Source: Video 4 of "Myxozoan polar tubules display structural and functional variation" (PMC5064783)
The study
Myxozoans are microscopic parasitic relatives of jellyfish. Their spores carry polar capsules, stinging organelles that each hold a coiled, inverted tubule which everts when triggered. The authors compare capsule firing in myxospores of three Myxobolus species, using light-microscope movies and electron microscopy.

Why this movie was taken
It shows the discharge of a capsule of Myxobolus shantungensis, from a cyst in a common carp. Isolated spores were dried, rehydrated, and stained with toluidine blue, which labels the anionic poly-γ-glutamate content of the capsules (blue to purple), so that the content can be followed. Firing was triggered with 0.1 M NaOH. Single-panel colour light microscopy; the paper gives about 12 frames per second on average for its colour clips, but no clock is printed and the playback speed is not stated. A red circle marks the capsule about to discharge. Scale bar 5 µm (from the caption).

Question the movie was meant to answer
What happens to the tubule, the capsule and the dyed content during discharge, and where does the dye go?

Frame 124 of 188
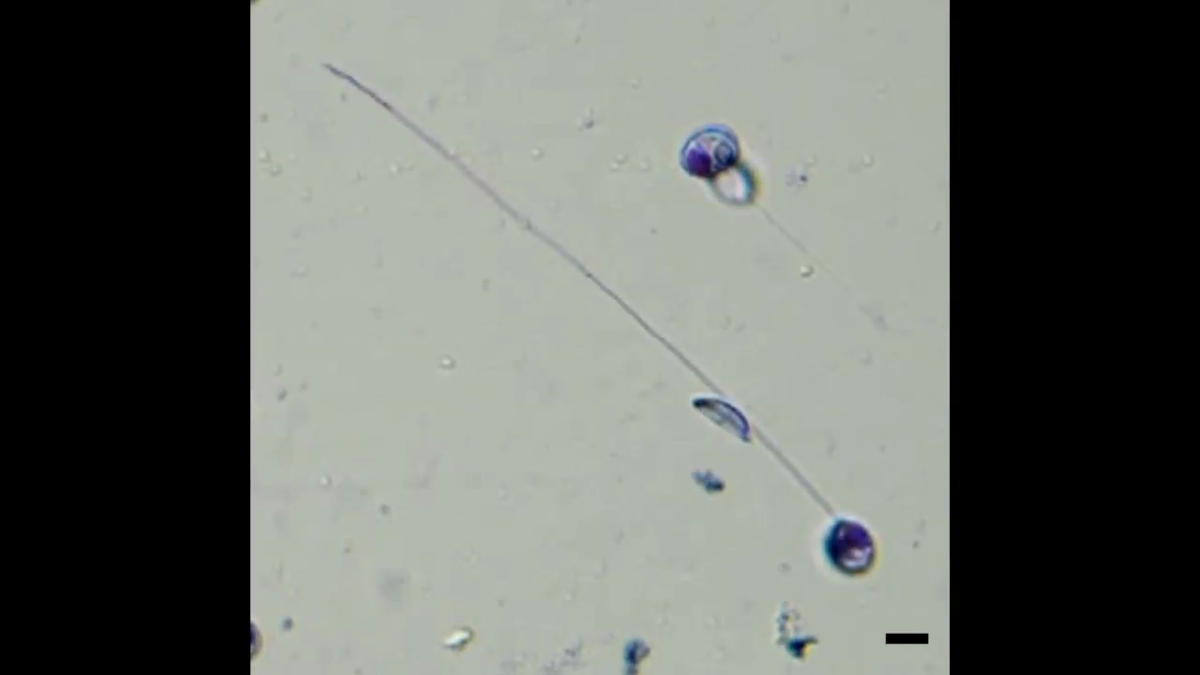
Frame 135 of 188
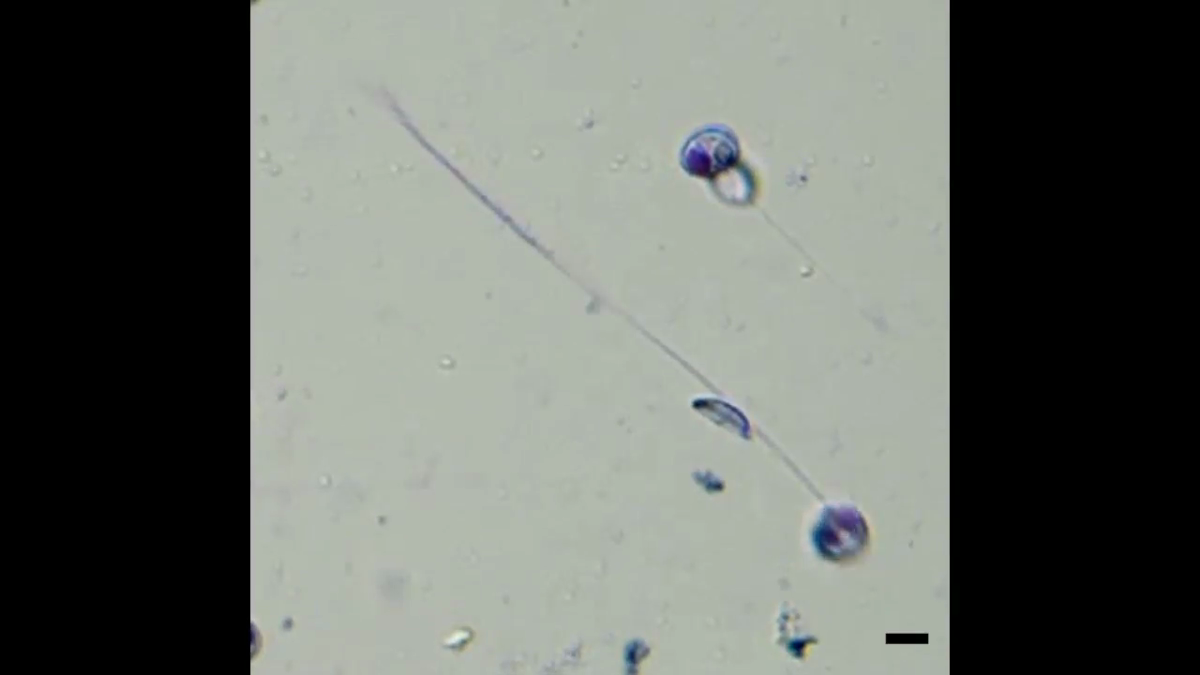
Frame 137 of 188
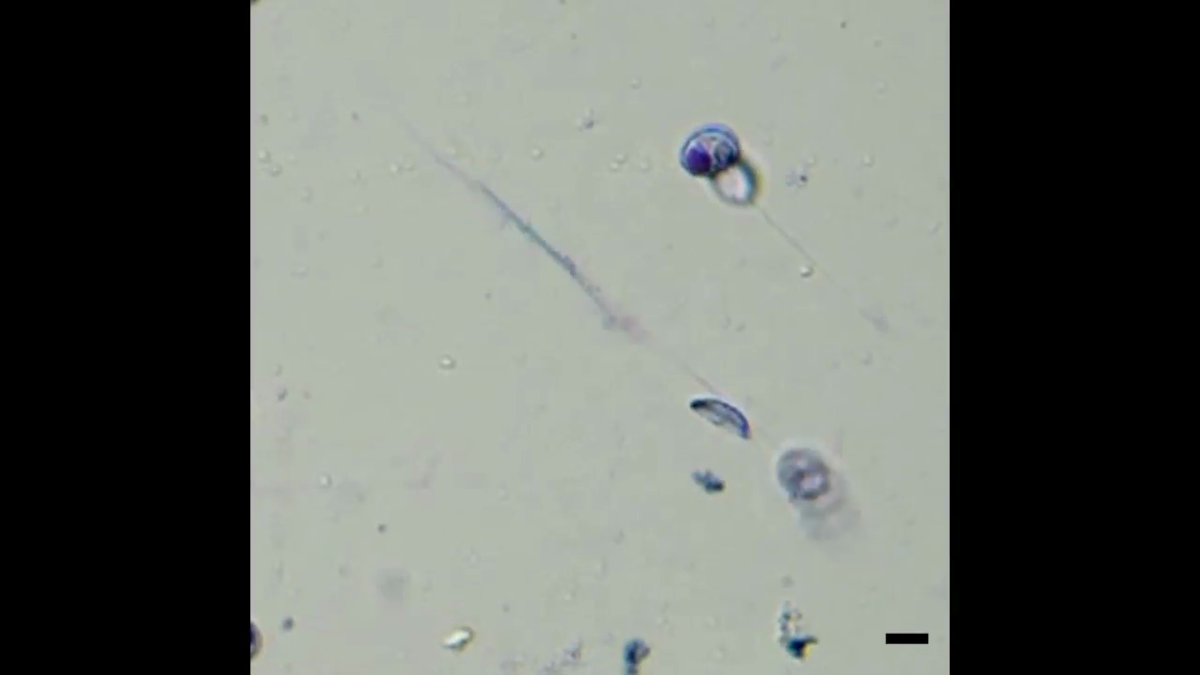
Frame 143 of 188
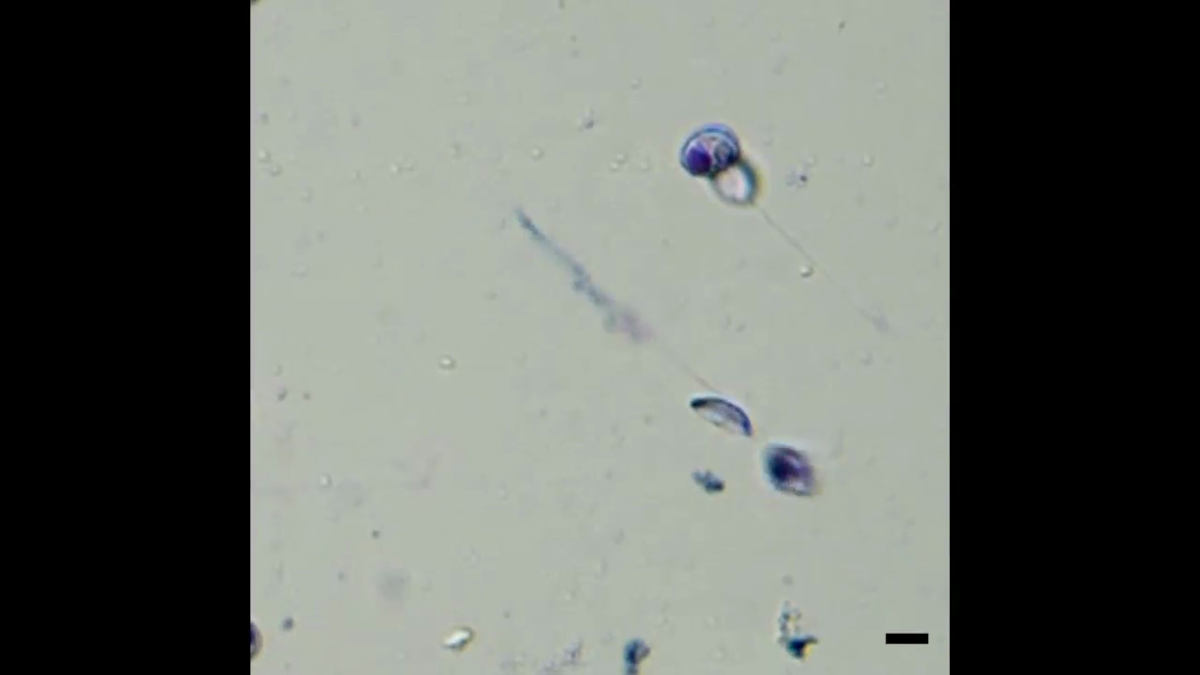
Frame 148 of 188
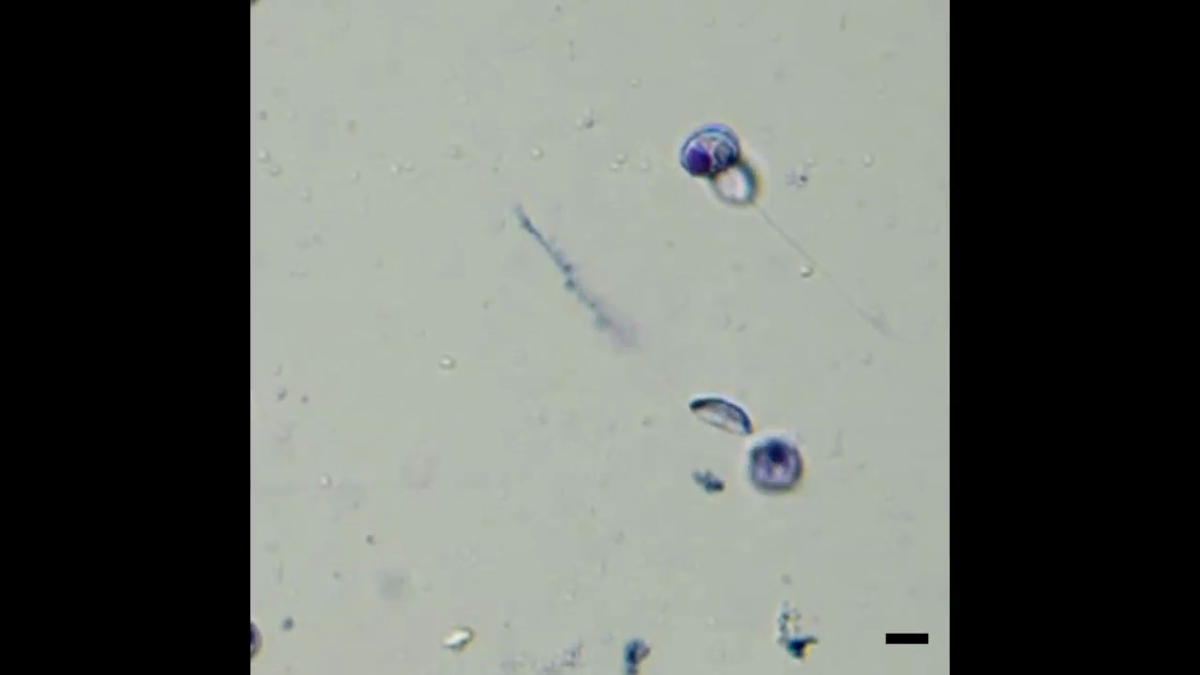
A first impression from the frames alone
One discrete site on the tubule changes before the fast recoil and then becomes the first visible outlet. Seen: the tubule stays extended and creeps back only slightly from about 108 to 133. A small bead appears midway at about 122 to 124, darkens to 133, and is a droplet hanging off the side at 135, when the fast shortening begins. Shortening and smearing become dramatic at 137. Inference: a local opening or weak point may act as a valve. Content accumulates there, breaks out, pressure falls, and the stretched wall is then free to recoil. This gives an order of events (local leak, then whole-tubule recoil) and explains why the tubule pauses before recoiling. The alternative is that recoil begins first and squeezes content out at the weakest place; held and blended pictures make that order uncertain.

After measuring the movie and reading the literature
A mid-thread bead leaks before fast recoil
In the one fired capsule filmed for this species, a dark bead forms halfway along the thread as slow shortening begins and becomes a side droplet as fast recoil begins, but the movie does not show that the leak causes the recoil.

The test that matters most cannot be run: there is one discharge of Myxobolus shantungensis, so whether the bead recurs, or recurs at the same place, is unknown.

In that discharge (1 of 1) the bead is real. It is within the thread's texture to frame 122, visible at 124, clear at 126, strongest at 128-129, slightly weaker at 132, and a droplet beside the thread at 135. It was not on the slide beforehand and moves with the thread. Fast recoil follows at 135-137.

The thread is not waiting while the bead grows. Length is 698-701 pixels up to frame 122, then 696, 691, 688, 685 and 672 at 124, 126, 128, 129 and 132. Slow shortening and bead begin in the same step, and about 4% is lost before the bead leaves the thread. Repeated and blended frames allow no finer order. The tip end darkens earlier, and other dark stretches form distally. So local leak precedes fast recoil, not all recoil; cause is untested.

The bead forms near a step, seen from frame 111, between a pale, broad distal half and a dark, narrow proximal half. I tested whether this is general. It is not seen as a midpoint step in Videos 2, 3 or 5, and focus could contribute. Most residue lies distal to the droplet, but 6-17% of its darkness lies proximal and the comparison window favours the distal side. The junction idea is therefore weak.

Side leak before fast recoil is seen in three M. klamathellus discharges: in Video 2 the tip moves from 932 to 912 pixels with the first leak, holds, then falls to 845 and 776; in Video 3 the spore moves 11 pixels, stays while leaks grow, then 128; and one of six circled events checked in Video 1, the other five unresolved. In one M. cerebralis discharge the thread shortens slowly with no leak.

The source paper reports lateral release with slow contraction and then recoil in M. klamathellus, similar, distal release in M. shantungensis, and contraction without openings in M. cerebralis. Its Fig. 1c shows a flat length plateau and then decline; the bead falls at the end of that plateau. It does not report the bead. A microsporidian tube also shortens after a pause, but cargo leaves by its tip.

My reading: a first lateral outlet as elastic shortening begins, a detail of a known process. A leak that speeds recoil is not excluded. More discharges of this species at the paper's 200 frames per second, and electron microscopy of its tubule, would decide.

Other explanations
(a) Valve: breakout lowers pressure and frees the recoil (about 15%). For: a leak precedes the fastest phase here and in 3 M. klamathellus discharges. Against: about 4% of length is lost while the bead is still on the thread; in Video 3 leaks grow from 591 to 613 with the spore still, then it jumps at 615; M. cerebralis shortens with no release, although far more slowly, so leakage might still speed recoil. (b) Recoil first, squeezing content out at a weak place (about 20%): the earlier tip darkening and the tip shift of 2-3 px at 117 (arc length unchanged) are compatible with it; onset is within one step, so not separable from the best explanation. (c) Fold or end of an inner uneverted tube (about 4%): it becomes a droplet, which argues against. (d) Debris, focus or codec (about 1% for the bead): absent from background, moves with the thread. For the optical step, focus remains a live rival.

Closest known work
PMC5064783 (source, opened in full): nearest. Same: full extension, pause, lateral release, recoil; distal release in M. shantungensis; contraction without opening in M. cerebralis. Left as new: the single bead and its mid-thread position in one discharge. PMC5566210 (C. shasta, passages opened): dye enters the tubule but is not released, no openings. PMC10931468 (microsporidian polar tube, passages opened): elongation, stasis during cargo passage, then shortening after cargo emerges; cargo leaves by the tip. PMC4321713 (Cnidoin, search opening only, not opened): elastic protein in Hydra nematocyst walls and tubules. No hit in eight searches described a mid-tubule bead before recoil, from titles and openings.

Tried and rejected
Midpoint step in other movies: absent. Peak by 5% of length is nearly flat in Video 2 (about 47-55 over most of it) and gradual in Videos 3 and 5. Bead as proximal limit of release: weakened; 83-94% of residue darkness lies distal to or at the droplet, but the test window was longer distally (about 213 against 67 px) and a pink smear lies just proximal. Pink-index maps for an earlier leak: codec blocks too large. Spore absorbance: confounded by rolling and blur. Automatic bead position after 135 jumps between clumps; not used. Video 2 off-axis count has a large offset; only its jumps used. My first report placed the bead in stage II and said seven searches; Fig. 1c moves it to the end of the plateau.

